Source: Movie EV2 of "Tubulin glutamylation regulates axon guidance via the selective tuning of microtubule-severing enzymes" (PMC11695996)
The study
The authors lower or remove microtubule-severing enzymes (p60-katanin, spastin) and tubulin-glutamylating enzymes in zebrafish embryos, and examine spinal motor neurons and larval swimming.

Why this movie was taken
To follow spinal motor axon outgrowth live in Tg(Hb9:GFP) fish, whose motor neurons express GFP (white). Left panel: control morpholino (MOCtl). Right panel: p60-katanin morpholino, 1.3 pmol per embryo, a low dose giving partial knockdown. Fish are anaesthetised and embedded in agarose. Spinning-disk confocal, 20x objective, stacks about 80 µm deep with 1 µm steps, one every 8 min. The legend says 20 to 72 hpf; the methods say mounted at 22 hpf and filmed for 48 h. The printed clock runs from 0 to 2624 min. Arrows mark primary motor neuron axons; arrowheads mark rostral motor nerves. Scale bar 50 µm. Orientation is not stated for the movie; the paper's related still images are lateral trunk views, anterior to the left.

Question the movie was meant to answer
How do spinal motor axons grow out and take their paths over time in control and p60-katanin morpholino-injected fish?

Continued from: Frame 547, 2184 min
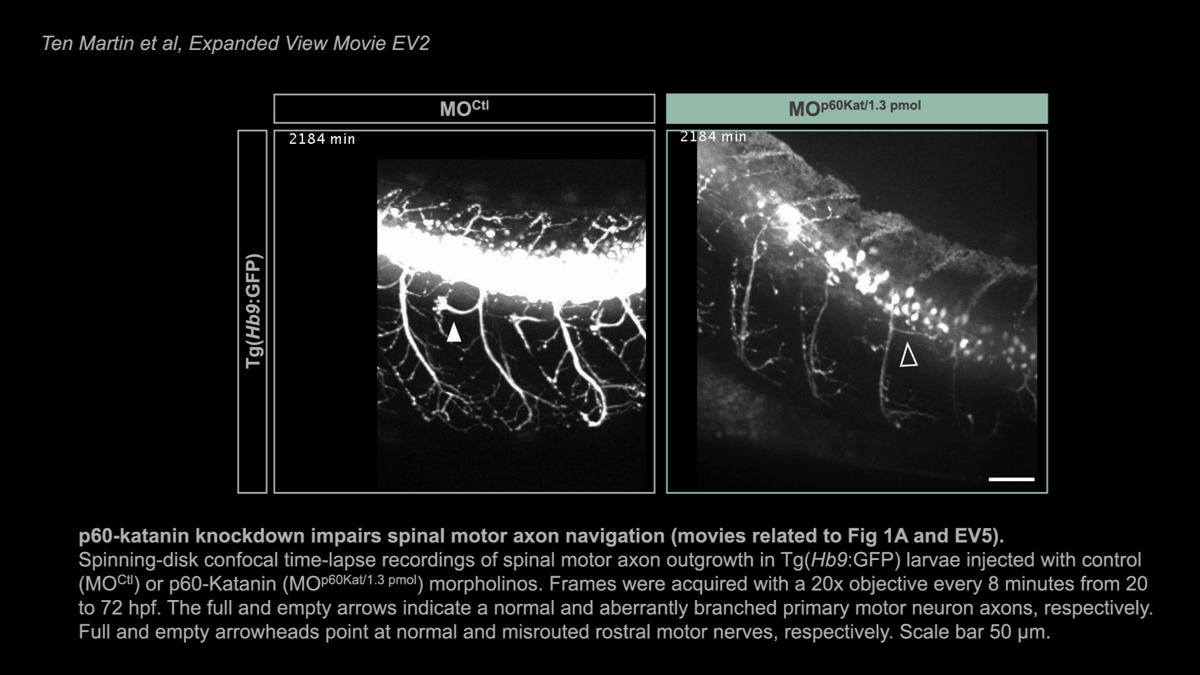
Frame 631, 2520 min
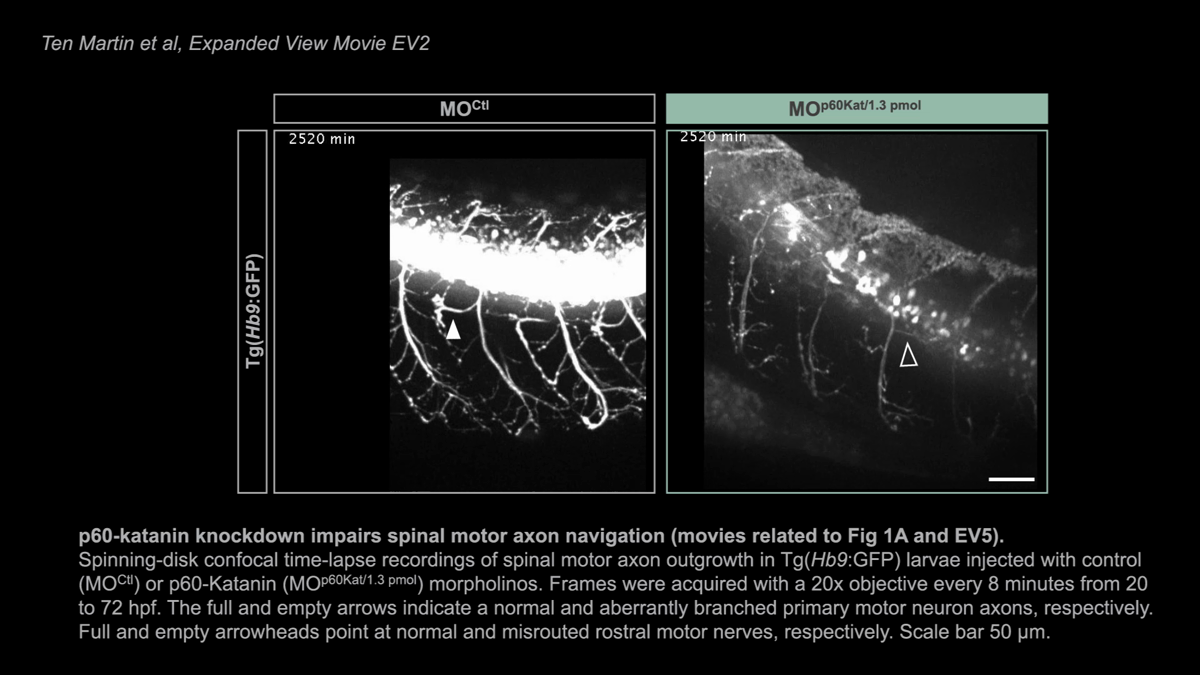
Control secondary axons are turning the rostral nerves from rostral growth to ventral growth into muscle. On the second axon, the knobby tip cluster stops spreading and sends a lumpy process roughly 20 µm ventrally, mostly by about 2450 min, alongside a thin beaded twig already there, so the long pause looks like a choice point rather than an end point. On the third axon, the ventral limb lengthens from roughly 45 to 70 µm by about 2300 min, meets an older twig from the main shaft, and then thickens. Followers are probably fasciculating along a pioneer, with microtubules filling the stalk.

The morphant's marked nerve still has no comparable rostral branch, only thin beaded fragments on that side. Its caudal branch remains faintly traceable beside the empty arrowhead, its end splayed and bent toward the cord, without clear further growth or correction. That supports a lasting routing error, although a dorsal nerve could also end this way. Morphant cord cells and shafts dim and look more beaded while surface tissue brightens. A depth shift or bleaching probably explains this, though some late decline in the fish's health cannot be excluded.

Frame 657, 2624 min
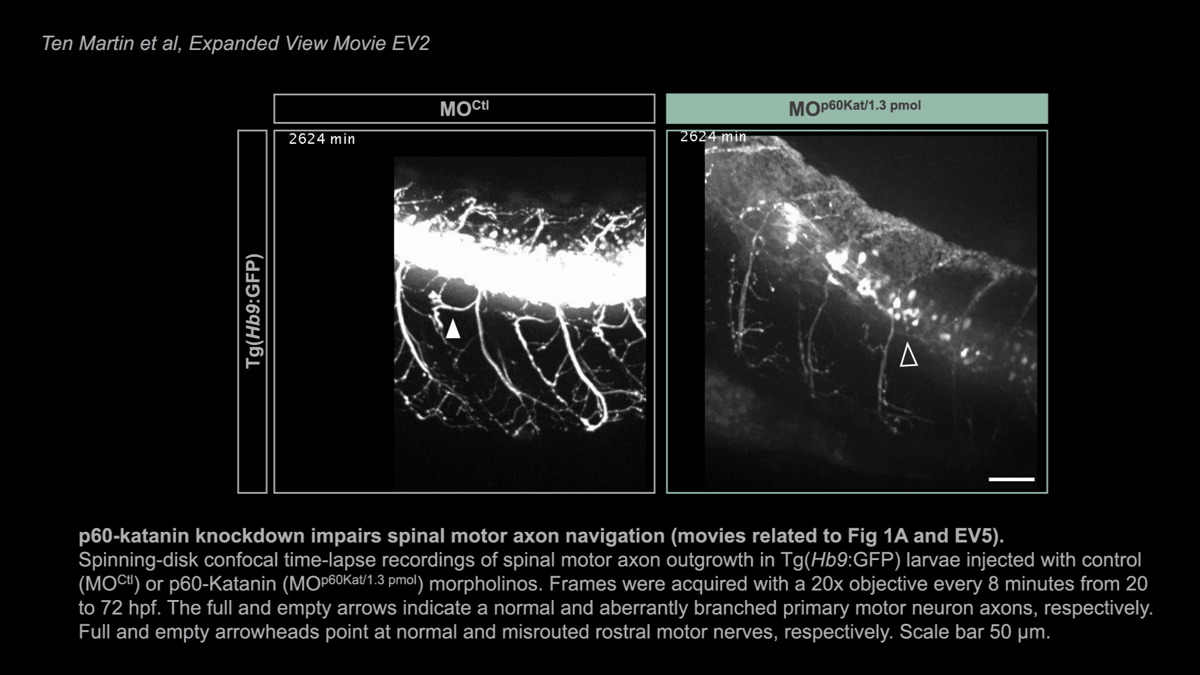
Control secondary axons are consolidating the ventral turn of their rostral nerves in this last stretch. On the second axon, the lumpy tip process becomes smoother and more continuous but gains at most a few micrometres, while the knobs around the turn become less prominent. The growth cone has probably moved from probing to one route, with microtubules filling the chosen process. The third axon's ventral limb, the main shafts and the terminal meshes hold.

The morphant's marked nerve still makes no visible rostral branch comparable to the control's. Its caudal branch is now barely traceable as the fish's GFP stays dim, so I can see neither correction nor further growth, and loss of signal would not prove retraction. Older morphant shafts and distal endings persist.

Overall, partial katanin loss spares cord exit and ventral elongation here, and a neighbouring nerve did turn rostrally, so the routing fault is patchy. Impaired microtubule remodelling during turning is a plausible cause, though this movie shows one fish per condition and no microtubules.

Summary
Spinal motor neurons send axons out of the cord through segmental exits. Growth cones read guidance cues, while microtubules, which katanin cuts, probably support the chosen branches. At 0 min, primary axons descend in both fish, but the marked morphant axon is forked and curled. Control axons gain roughly 35 to 50 µm by 240 min, then slow. Dorsal processes, probably MiP axons, emerge from about 70 min and form arches by 456 min, and ventral axons build arbors, denser in the control by 1064 min. Proximal side branches, probably of secondary axons, start in the morphant by about 1130 min and become clear in both fish by 1520 min. Between 1616 and about 1776 min, two control rostral nerves reach roughly 45 to 50 µm, pause, then turn ventrally, one from about 1860 min and the other mostly by 2450 min. One morphant nerve also forms a rostral arc of roughly 45 µm by 1848 min. The marked one instead crosses its own shaft from about 1800 min, extends roughly 45 µm caudally by 2024 min and loses its rostral side. Older shafts persist in both fish, though the morphant's GFP becomes dim. The microtubule mechanism is inferred, not seen.

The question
The movie answers this partly. Control primary axons leave segmentally, grow ventrally and then arborise (0 to 1064 min). Rostral nerves form later, pause and turn ventrally (1592 to 2624 min). Most morphant primary axons follow similar ventral paths, but the marked one keeps two branches (0 to about 600 min) before leaving the field; the same nerve returns at 1368 and 1536 min with a thick shaft and an arbor, its loop out of view. A late morphant nerve switches from a rostral to a caudal route (1800 to 2184 min), while a neighbour turns rostrally, so route choice looks patchily affected and elongation spared. Spastin loss gives a similar caudal turn (PMC6141775). Limits are one fish per condition, drifting fields, unmatched segments, the morphant's curved trunk and dim GFP, and normal dorsal nerves that also leave caudally. The caudal branch is barely traceable at 2624 min, so its final fate is unknown.

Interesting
1. Control rostral nerves advance, pause with a splayed tip, then turn ventrally, after about two hours in one segment and about ten in the next. The pause could be a choice point, perhaps awaiting a cue or followers. I am confident of the sequence in two nerves, but not of the cause. Sparse membrane labelling with a microtubule plus-end marker, plus ablation of the pioneer axon, would test this.

2. The marked morphant axon's two branches converge into a narrow loop from about 290 min. They may share guidance or fail to repel each other. Confidence is low, because two axons or overlap in depth would look the same. Single-neuron labelling, with katanin restored in that cell, would separate these.

3. The misrouted morphant growth cone sits rostral to its nerve for about eleven hours before crossing to the caudal side, while its rostral part shrinks. Reduced severing may weaken the hold of microtubules on the first side chosen. I am confident of the crossing, but not of the cause, and joining a dorsal nerve would look similar. Imaging microtubule plus ends in that growth cone, with katanin restored in motor neurons, would test this.

